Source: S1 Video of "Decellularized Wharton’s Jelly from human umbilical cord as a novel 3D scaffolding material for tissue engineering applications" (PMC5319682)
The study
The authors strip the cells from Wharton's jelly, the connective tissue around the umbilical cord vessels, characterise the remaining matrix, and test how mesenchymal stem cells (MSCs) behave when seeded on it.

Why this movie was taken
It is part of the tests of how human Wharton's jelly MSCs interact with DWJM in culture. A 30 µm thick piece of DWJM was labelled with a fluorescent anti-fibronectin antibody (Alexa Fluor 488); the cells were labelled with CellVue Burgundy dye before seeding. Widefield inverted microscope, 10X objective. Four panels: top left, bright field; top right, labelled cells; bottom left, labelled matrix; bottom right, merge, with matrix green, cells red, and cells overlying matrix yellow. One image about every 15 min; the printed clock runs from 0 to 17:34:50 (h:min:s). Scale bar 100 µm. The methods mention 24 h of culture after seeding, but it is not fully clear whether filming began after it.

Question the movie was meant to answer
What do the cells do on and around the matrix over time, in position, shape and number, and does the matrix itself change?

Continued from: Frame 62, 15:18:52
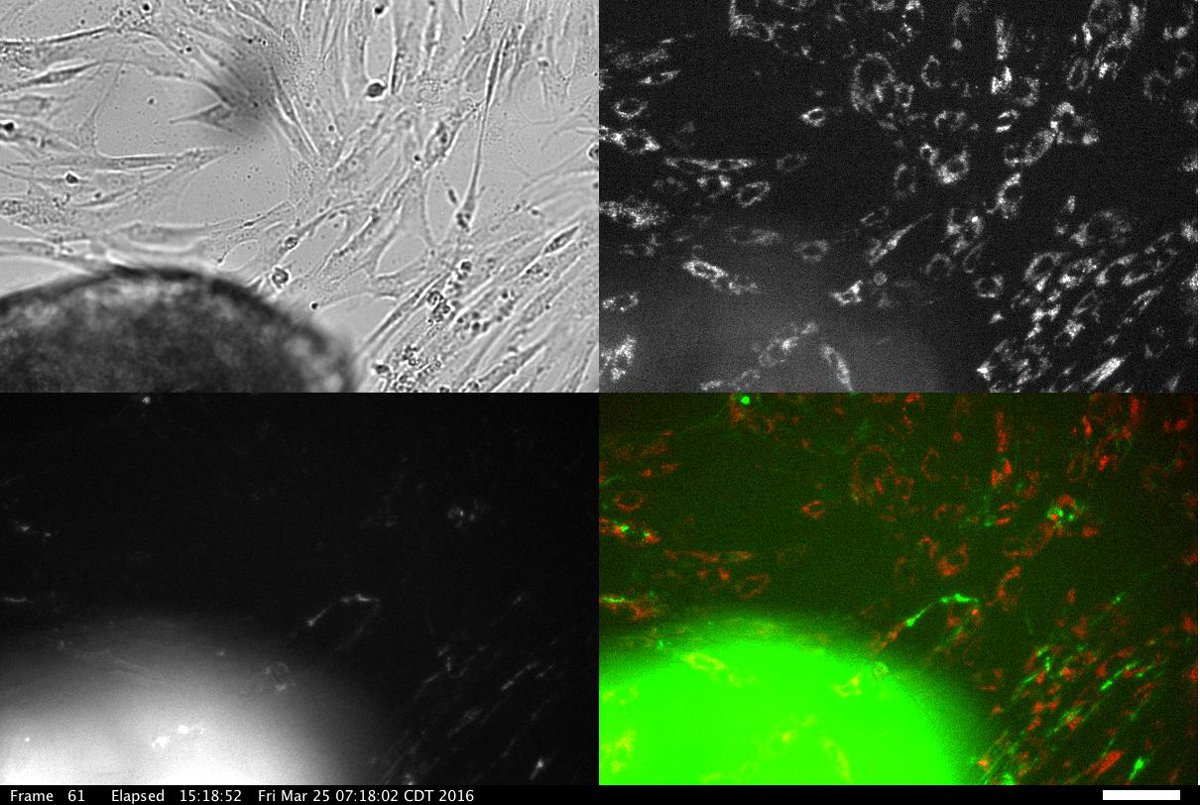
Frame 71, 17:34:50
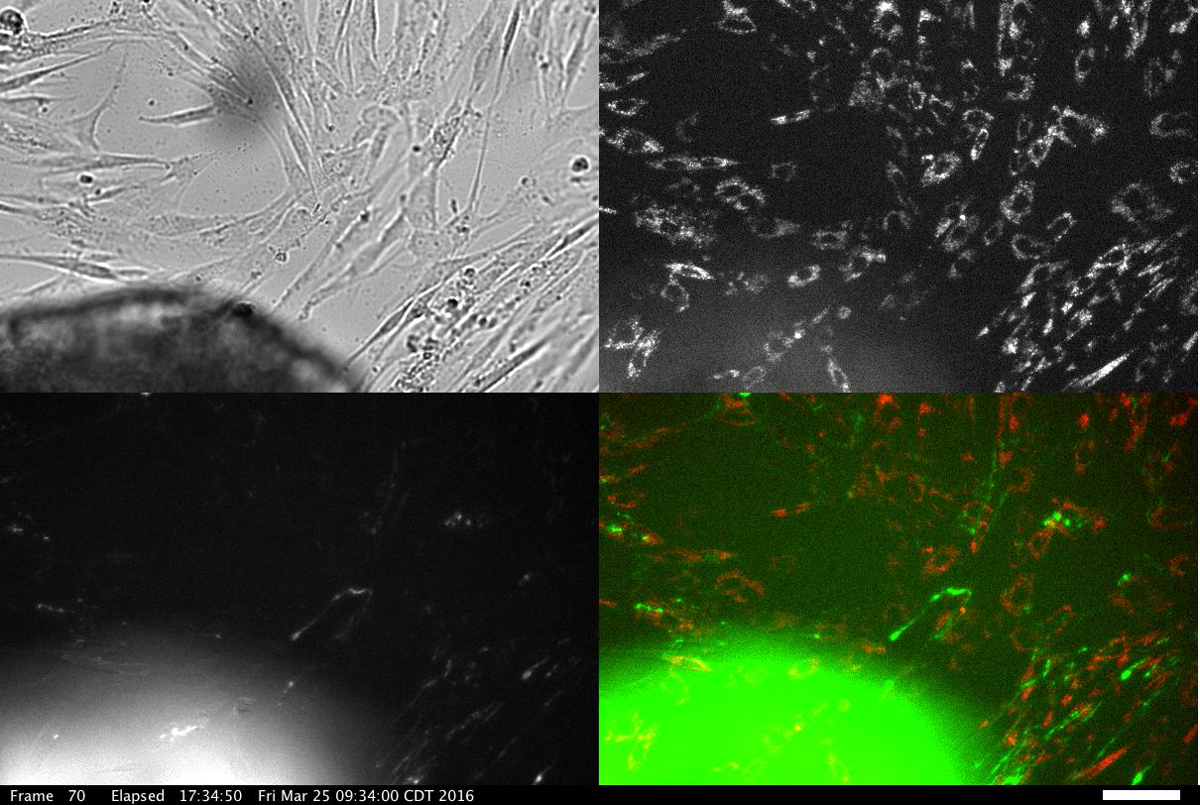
The system ends with the matrix still compacting, though more slowly, while fibronectin keeps being drawn into lines and the cells keep dividing on the dish. The upper margin retreats by about 25–30 µm. A small rounded body carrying fibronectin label moves roughly 60 µm to this edge, mostly by 16:34, and stays there as a dark knob; it was probably tethered to the matrix and reeled in by cells or fibres.

The curved strand's near end is pulled some 20–30 µm toward the matrix as its cell shifts the same way, supporting cell traction. Well away from the matrix, fibronectin specks become a line of about 100 µm beside spindle cells, so cells appear to redistribute it locally, though newly assembled fibronectin that bound leftover antibody is possible.

On the dish, a cell rounding at 15:18 shows a mid-line at about 15:34, probably a metaphase plate, becomes two touching bodies by 15:49, and has spread by 16:34. Division is therefore a recurring behaviour here, but net population growth remains unmeasured.

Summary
Wharton's jelly MSCs and the decellularized matrix behave as one mechanical system: cells appear to grip the matrix and dish, pull, release and re-attach while the matrix compacts, and they divide beside it. Cells are already attached at 00:00. By 01:43 the far corner has drawn in by 150–200 µm, and marginal cells stretch into spindles bridging matrix and dish. From 01:43 to 08:31 the piece shortens and slides inward, probably over a nearly stationary dish, and these bridges fail; some cells spread on the dish, while one withdraws toward the matrix. The sheet becomes a smooth mound by about 10:47, then retreats past cells that stay in place on the dish beneath it (13:02). From about 13:00 to 17:34, fibronectin strands outside the bulk straighten and lengthen along cells as compaction slows. At least eight dish cells round up and split between 04:14 and 15:49. Integrin adhesion and actomyosin traction, known from other work, would explain the pulling, but neither was labelled, and passive curling may contribute.

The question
The movie answers much of it. It answers position and shape well: cells bridge the edge, release, respread, align and move on the dish (01:43–08:31), and some lie beneath the matrix (10:47–13:02). The matrix clearly changes, from an angular sheet at 00:00 to a rounded, retreating mound at 13:02 and 17:34, with fibronectin strands left among cells. On number, proliferation is clear on the dish, with pairs at about 04:14, 04:29, 06:30, 09:31, 10:02, 12:47, 14:03 and 15:49 and a probable one near 09:46. Net growth is not measured, because migration and newly exposed dish also add visible cells, and division over the opaque matrix would be hidden. Widefield imaging cannot establish entry into the matrix, and blurred fibronectin does not show degradation.

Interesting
1. The matrix retracts strongly and unevenly. Cells may contract it, which would matter for its use as a scaffold. Retraction is certain; its cellular cause is probable. In the paper's companion movie of another seeded region, the border keeps its shape and shifts far less, so cells alone do not always produce it; a free, poorly anchored corner may be needed. Film cell-free DWJM beside seeded pieces with and without blebbistatin, adding traction-force imaging.

2. Fibronectin lines appear along cells up to the far side of the field, and one strand straightens as its cell moves (14:00–15:00). Cells may pull out and carry old matrix, or assemble new fibronectin that binds leftover antibody. I am fairly confident of traction on that strand, less so of the distant lines' origin. Covalently label the matrix before seeding and give the cells differently tagged fibronectin.

3. Cells beneath the matrix stay on the dish as it slides away, suggesting that they grip the dish more strongly than the matrix. The location is well supported, the preference a guess. Use confocal stacks, and compare adhesive with non-adhesive dishes.

